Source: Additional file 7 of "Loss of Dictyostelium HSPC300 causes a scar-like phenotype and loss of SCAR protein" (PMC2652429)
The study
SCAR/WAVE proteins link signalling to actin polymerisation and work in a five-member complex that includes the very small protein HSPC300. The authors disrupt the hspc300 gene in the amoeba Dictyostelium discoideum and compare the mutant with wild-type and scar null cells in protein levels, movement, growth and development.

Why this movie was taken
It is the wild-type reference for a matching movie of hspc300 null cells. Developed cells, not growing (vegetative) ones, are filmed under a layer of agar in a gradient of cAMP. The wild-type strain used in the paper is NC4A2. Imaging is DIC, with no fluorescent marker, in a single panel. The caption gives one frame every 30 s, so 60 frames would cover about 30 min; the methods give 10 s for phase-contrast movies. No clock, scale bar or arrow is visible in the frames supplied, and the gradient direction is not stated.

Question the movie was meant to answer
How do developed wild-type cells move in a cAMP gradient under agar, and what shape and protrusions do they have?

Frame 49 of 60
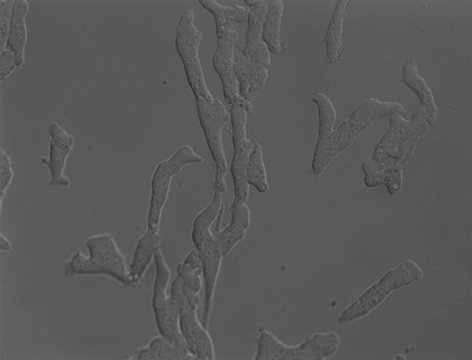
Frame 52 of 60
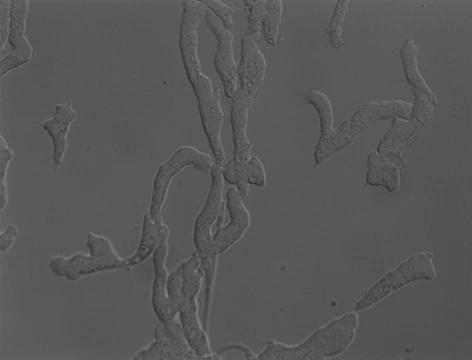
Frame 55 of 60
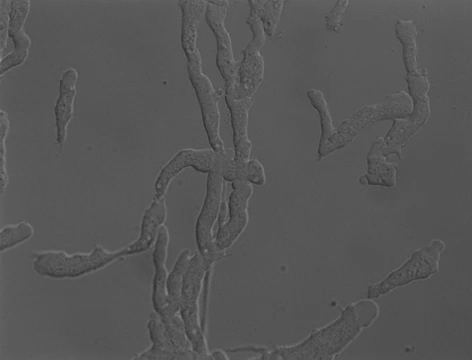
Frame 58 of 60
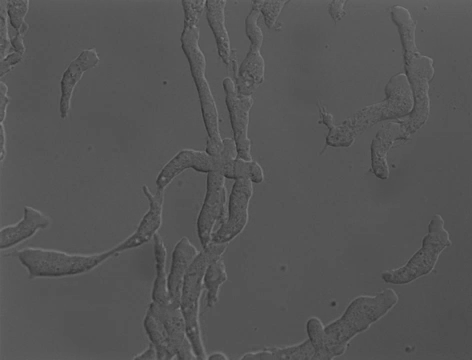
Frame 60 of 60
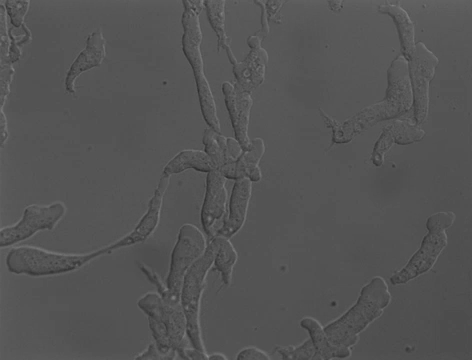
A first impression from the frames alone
A stalled cell and an incoming cell form a transverse bar that file cells slide past. Seen: the compact follower loses its forward arm and its exposed end barely moves from about frame 46 to 58. A lobe appears on the other side of the file (51-52), toward the incoming hooked cell. By 53-55 the two look like one bar at right angles to both files, with no clear border between them. File cells keep advancing above and below the bar, and their outlines run across it. Inference: the cells lie in two layers under the agar, so one cell can be wedged without blocking the stream. The lobe and the hooked cell growing toward each other could mean mutual attraction, chance collision, or one cell sliding over the other. The notes treat crossing and the compact cell separately and do not explain the stall or the shared bar.

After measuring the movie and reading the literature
A turned amoeba lies across a moving file
In one crowded stream of amoebae under agar, one cell slowed, turned sideways across a file and touched an incoming cell, while one neighbour slid past in overlap and a second probably did; why it slowed is untested.

What could not be tested comes first: single-plane DIC cannot order the layers, no marker shows front activity, and this is one event in one movie.

Developed Dictyostelium climbing a cAMP gradient under agar form files. One compact cell beside the right-hand file slows, pushes a lobe out on the file's far side and ends lying across it, touching a hooked cell that arrives from the left. Its rear moves 4.25 px/frame in frames 36-46, 2.1 in 46-51 and 0.64 in 51-60. A strand linking it to cells ahead is gone by 49-50, but whose strand it was is unclear. The lobe appears at 49-50.

The bar is two abutting cells: a border shows at 52-54 and 60 and is unresolved at 55-59. One of two right-file cells is seen in overlap and leaving; for the second, passage is probable only. The inner edge weakens from -10.0 to about -3 and returns to -8 or -9 at 58-59, but is -2.7 at 60 and the opposite edge is weak throughout. Left-file cells are unresolved.

The claim that the file streams past unhindered is too strong. At 54-60 the upper right rear, the lower right rear and the hooked cell also slow near the bar, while an isolated cell moves at 8.3 px/frame. Local congestion is therefore a live rival for the stall, at about 28%.

I still favour sideways re-fronting, about 60%, because slowing and strand loss precede the lobe and full overlap. An isolated cell turns transverse and drops from 5-5.8 to 2.6 px/frame before recovering. But that is 1 of 3 contact-free cells: one keeps steady speed and a third is oblique and slow. So the manoeuvre is possible without contact, not shown to be common. Another transverse arm crosses two file tails at 41-47. Attraction is unsupported: the hook bends rightward before the lobe exists.

The other movies opened offer no files to cross. The source paper uses the movie only for speed and pseudopod size; all four figures were opened and none shows this experiment. The nearest opened paper describes de novo lateral pseudopodia that redirect starved cells; contact following is also known. What remains new is only this combination in a single event. Two-colour z-stacks would be needed.

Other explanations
(a) Wedging or local congestion is the main cause of the stall: about 28%. For: slowest phase coincides with overlap; upper right rear, lower right rear and hooked cell also slow at the bar in 54-60 while an isolated cell does not. Against: slowing starts at 46-51, before full overlap; the cell still extends a lobe.
(b) Mutual attraction of lobe and hooked cell: about 8%. For: both reach x about 222 at 49-53. Against: the hook bends right at 46-48, before the lobe; a left-file front reaches the same place. One event cannot decide.
(c) The bar belongs to the file cells: about 2%. Against: the bar persists after the upper cell has left.
(d) Drift, splice or display artefact: about 1%.
(a) and the best reading may act together.

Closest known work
Nearest opened: PMC2668753 (passages): starved Dictyostelium extend occasional de novo lateral pseudopodia, at about 100 degrees to the previous one, which change direction. Same: sideways re-fronting. Differs: buffer, no cAMP gradient, no stream or overlap.
PMC7213982 (opened, passages): colliding cells of a non-chemotactic mutant either follow tail to tail or do not; it cites following in wild-type streams. Same: files and contacts. Differs: no transverse cell crossed by a file in the passages read.
Abstracts only, not opened: PMC5051935 and PMC7007555 (confinement and compression change protrusions); PMC5445419 (head-to-tail streams).
Left as new: only this particular combination, one sideways cell crossed by a file cell and abutting an incoming cell. No match in 10 searches of titles and abstracts, which is weak evidence of absence.

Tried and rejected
Dust-spot drift check: passed. Kymographs: file overlaps too tangled for automatic speeds, so file-cell rears are by eye. Inner-edge profile: shows overlap only weakly on the right edge and cannot order the layers. Contact-free cell search: 3 distinct cells (4 tracks, two being the same cell); transverse pause in 1 of 3. Dropped from my first version: 'neighbours slide freely', 'ordinary behaviour here', and the strength of the wedging rejection. Unassigned: the 55-58 lobe at x 222-234 and the 59-60 right lobe.

